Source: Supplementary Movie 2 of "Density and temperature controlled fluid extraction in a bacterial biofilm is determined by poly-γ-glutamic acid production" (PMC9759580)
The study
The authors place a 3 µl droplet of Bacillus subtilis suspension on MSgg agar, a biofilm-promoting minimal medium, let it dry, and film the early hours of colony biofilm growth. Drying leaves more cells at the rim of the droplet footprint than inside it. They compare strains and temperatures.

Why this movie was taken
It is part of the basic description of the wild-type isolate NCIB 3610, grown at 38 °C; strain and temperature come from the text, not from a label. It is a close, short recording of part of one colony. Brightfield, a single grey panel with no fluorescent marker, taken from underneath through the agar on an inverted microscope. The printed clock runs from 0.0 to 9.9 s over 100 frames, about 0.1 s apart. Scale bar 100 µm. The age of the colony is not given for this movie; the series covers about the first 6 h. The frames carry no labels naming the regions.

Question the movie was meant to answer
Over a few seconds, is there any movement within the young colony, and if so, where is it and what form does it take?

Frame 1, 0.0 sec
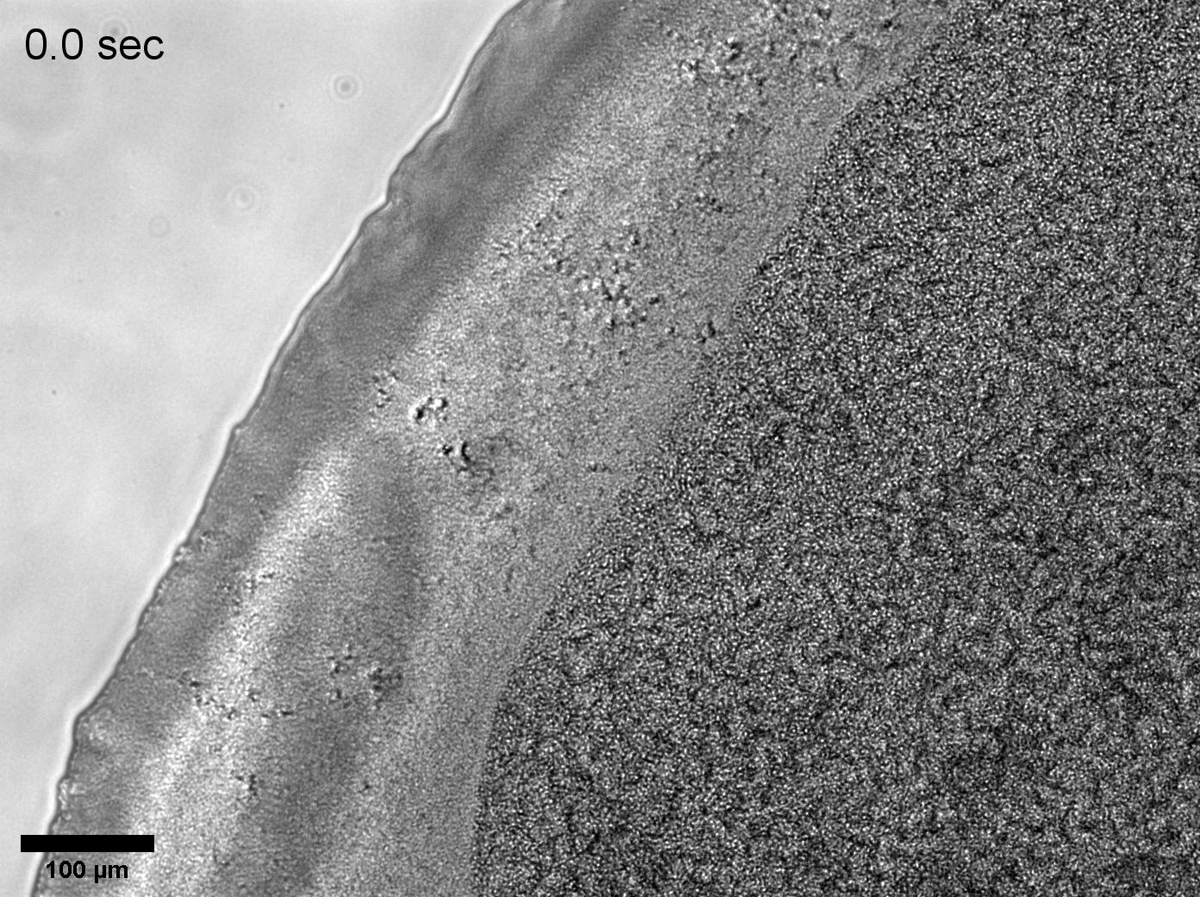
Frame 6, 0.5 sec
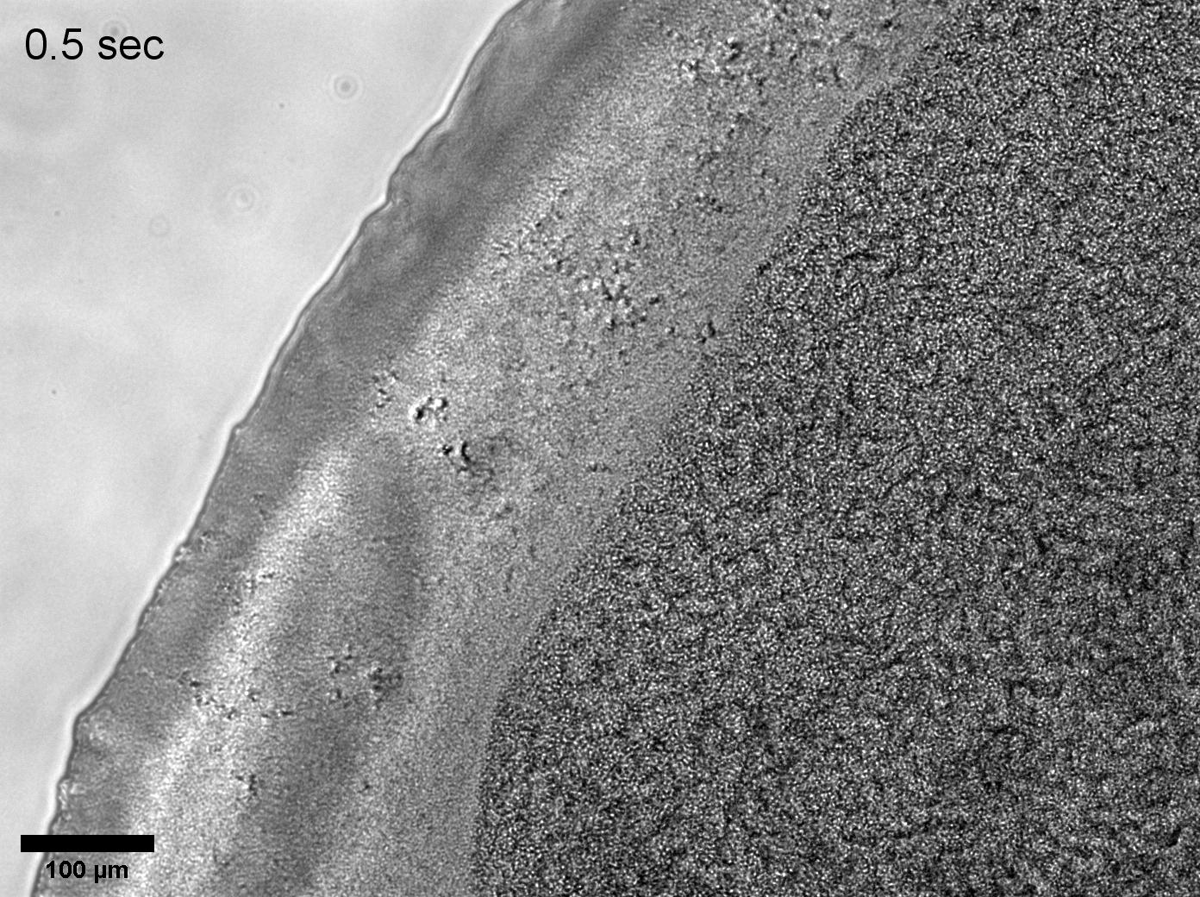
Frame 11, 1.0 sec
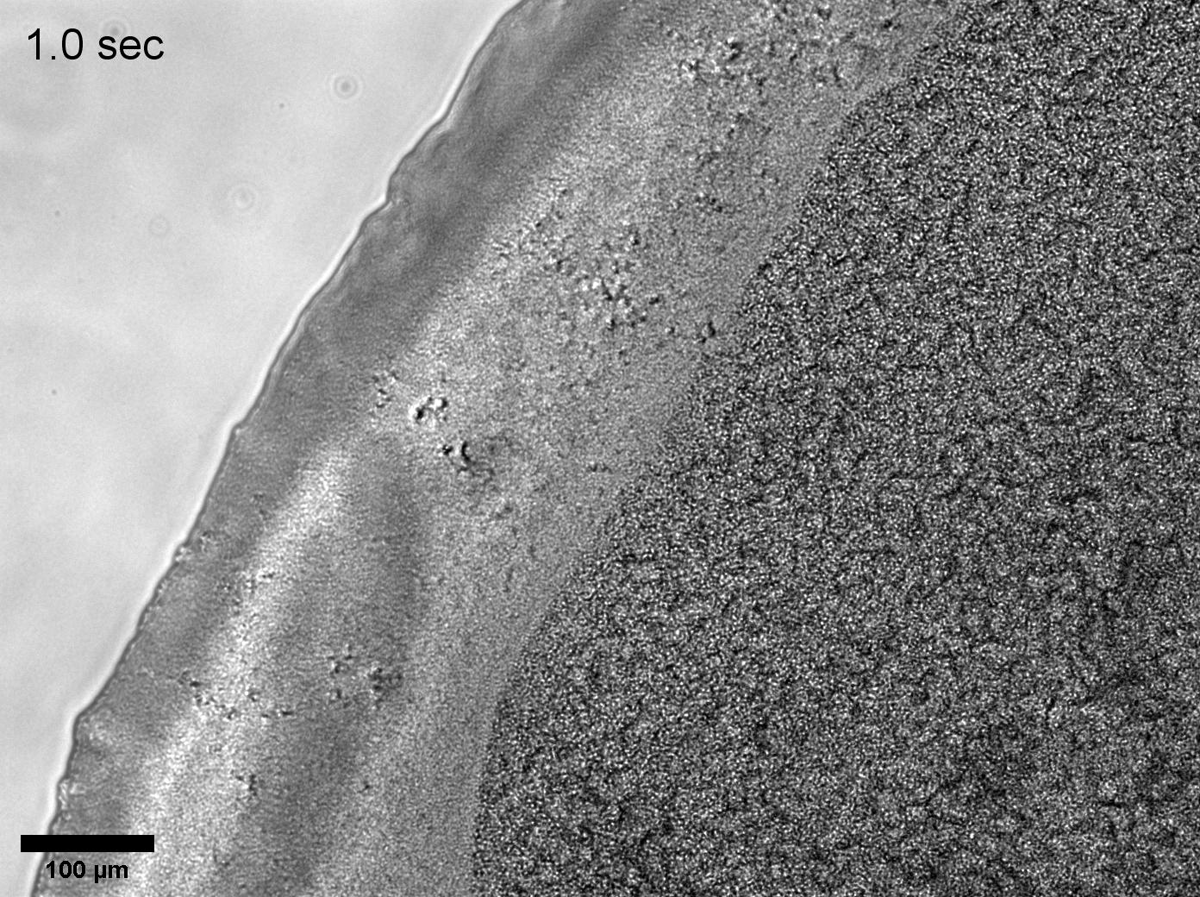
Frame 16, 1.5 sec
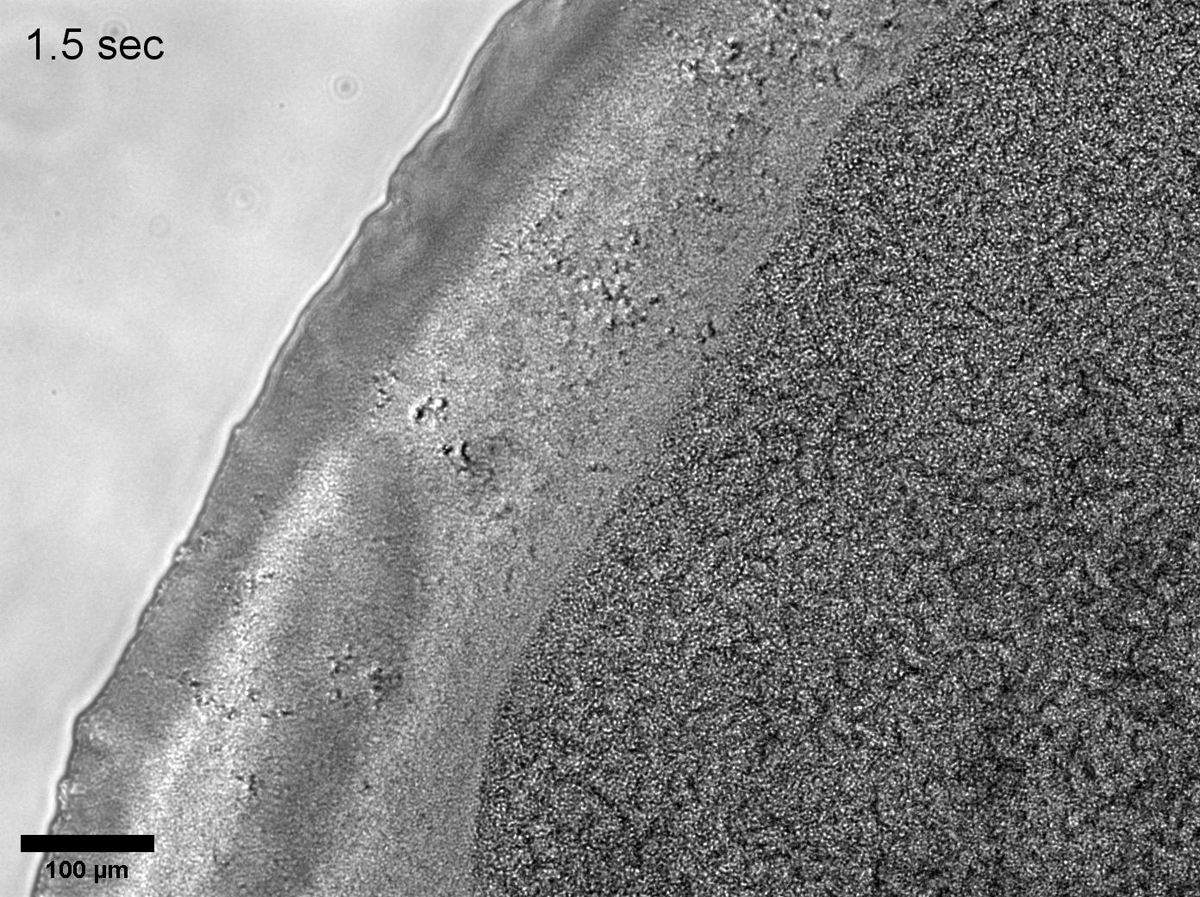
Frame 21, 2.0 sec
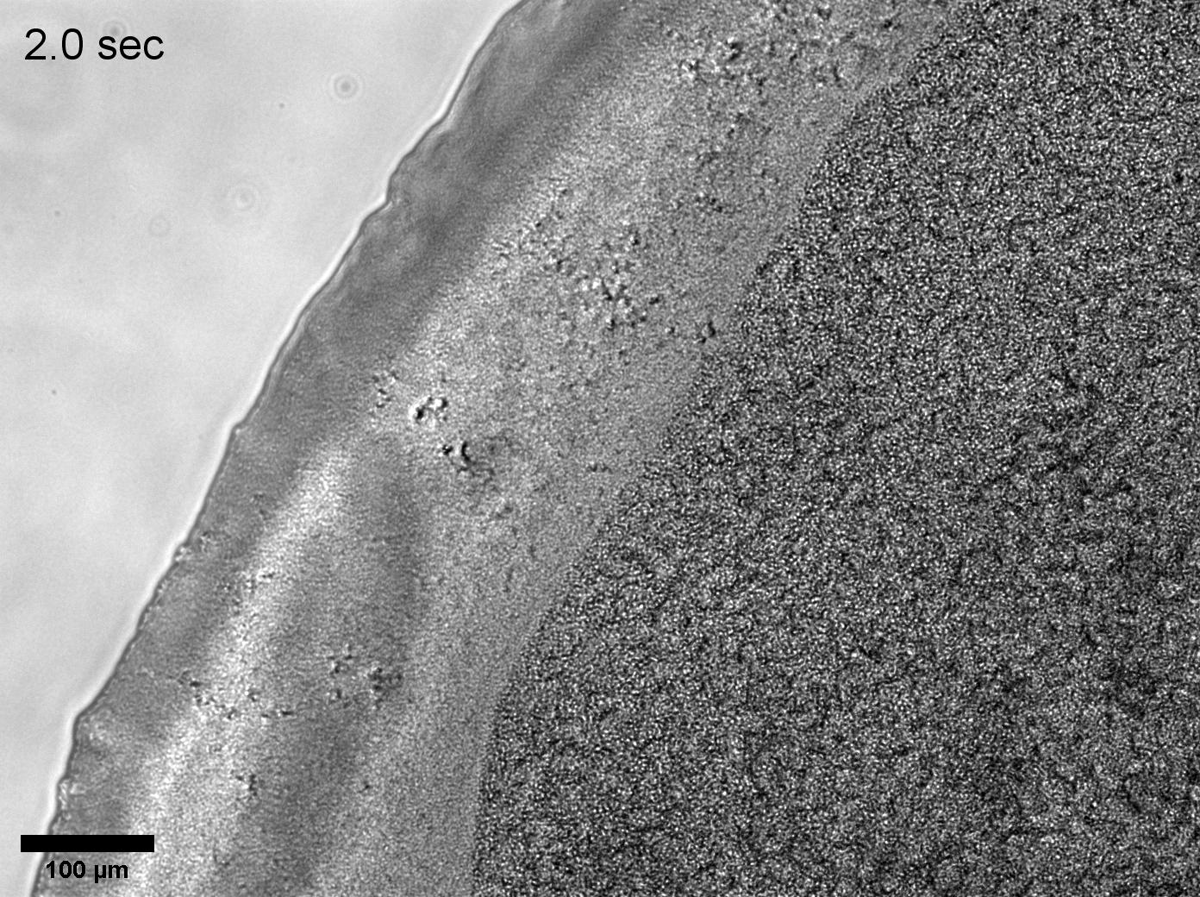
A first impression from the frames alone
Mobility stops within about a few cell lengths, after a much wider slow zone. Frames: the interior grain rearranges continuously while the rim keeps every cluster. The notes place the stop within 15–20 µm, but group drift already falls from about 4 µm/s more than 100 µm inside to 1–2 µm/s in the last few tens of micrometres. The sharp stop and the wide slow zone are two length scales, so they may have two causes. Inference: the stop could be a threshold in crowding, free liquid, attachment or motility gene state. The slow zone could be drag, a thinning film or rising density. The background explains more cells at the rim but not a step in mobility.

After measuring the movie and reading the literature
Sharp stop is partly a viewing-time effect
In one film of a young colony, swirling bacteria slow gradually over about 50-60 micrometres before a motionless rim, and the edge looks sharp partly because even slow motion scrambles the picture within seconds.

The main limits first: this is one ten-second film of one wild-type colony edge, with no measure of thickness, density, single cells or gene state. It can show where motion falls, not why.

The rim is motionless: its texture correlates at 0.98-0.99 over 5 s and drifts at most 0.12 pixel. The interior loses half its pattern in about 0.1 s. Between them, group speed rises from 0.8 um/s beside the rim to 2.7 at 20-25 um and 5.5 at 50-60 um, then levels off. The first reader's slow zone is real, with a faster plateau and most of the change within 60 um. A Fourier test shows a weaker change continuing to 120-200 um, so a wider zone is not excluded.

The sharp stop is less secure as a separate thing. Its width depends on waiting time: 51 um at 0.1 s, 23 at 0.5 s, 14 at 2 s or more. After seconds even slow cells have moved one grain, so the picture is scrambled almost up to the rim. One smooth gradient gives the trend and midpoints. It does not give everything: the edge stops narrowing at 14 um where the model predicts less, some immobile texture persists 3-9 um inside, and the mobile texture's rate falls two- to threefold but not to zero. Blur, a jagged boundary and 24 um windows may explain these; a real narrow mixed layer may too. Two scales do not demonstrate two causes, nor exclude them.

In the one epsA-O film the speed profile and lag-dependent edge recur, so EPS is not required there. The zone is one to two swirl sizes, and flow lasts longer near the rim, which fits swirls weakening beside a solid neighbour; crowding remains possible because contrast changes too.

The paper maps speed (Fig. 1e; Movie 3) and pools it in a histogram, but I found no profile against distance. In Serratia, a narrow width by intensity and a wider one by velocity are already published (PMC6299137). This is a new case of a known kind.

One lead remains. The frozen boundary moved inward about 1.1 um in 9 s, in 20 of 21 segments, with contrast falling and brightness rising only in the 0-3 um band. In epsA-O it was 11 of 19, no clear creep. Local focus or thickness change is not excluded, and Movie 6 may already depict an inward front. A few minutes of the same view at fixed focus would decide.

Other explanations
1. Two causes: a real narrow layer, such as a mixed or trapped layer of 10-14 um, plus a separate slow zone (about 30%). For: 14 um floor, residual immobile texture, finite mobile rate at the rim, contrast rising from rms 25 to 43 within 20-30 um. Against: no step in PIV speed or pattern rate; width depends on lag.
2. Crowding or thinning film, rather than flow coupling to a solid, sets the gradient: cannot be separated. For: contrast gradient; normal and tangential speeds fall together, not the wall signature I looked for; fine-scale rates slow too. Against: nothing direct.
3. PIV artefact from window overlap and noise (below 10% for the whole 50-60 um zone). Windows smear about 12 um; synthetic 0.5-6 um/s returns 0.4-6.1; in Movie 13 speed rises five-fold while peak correlation changes only 0.80 to 0.70.
4. Motile cells hidden above or below the imaged rim plane: not excluded.
5. Gene state or EpsE clutch: gene state untestable. EpsE is in the eps operon (PMC3000366 abstract), so the similar profile in 1 epsA-O film argues against it as a requirement.

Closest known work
PMC6299137 (opened, passages): active/UV-immobilised interface in Serratia swarms. Same: flow gradient across the interface, longer flow decay time near it, narrow width by intensity (4-10 um) and greater width by velocity, attributed by hypothesis to vortex (20 um) against bacterial (5 um) scale. Differs: artificial passive zone, other species, interface eroding. Left as new: a natural B. subtilis coffee-ring rim, dependence of edge width on lag, and a static side that seems to grow.
PMC9200279 (opened, passages): stationary aggregates among swarming B. subtilis; active-cell speed rises with density. No rim profile found in passages read.
PMC7963483 (opened, passages): kanamycin-induced swarm-to-biofilm transition. No static-rim profile found.
PMC3000366 (abstract only): EpsE clutch.
PMC9759580 (opened): source.

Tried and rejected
Stage drift and consecutive duplicate frames excluded. Shuffled PIV gives 31-39 um/s at c 0.18-0.28, so real vectors are not chance peaks. PIV without static subtraction gives the same profile, slightly lower. PIV beyond -10 um on the rim side is noise and not used. Rigid-wall signature (normal flow suppressed more than tangential) not found. Peak-free Fourier test did not confirm that motion vanishes at the rim; implied speed also varies with q, so it is not a calibrated cell speed. Inward creep in epsA-O not distinguishable from zero. The epsA-O 10% points at -30 um are noise in a dim strip, and whether that strip is rim or agar is unsettled. Truncated epsA-O output of a check was rerun as a check.

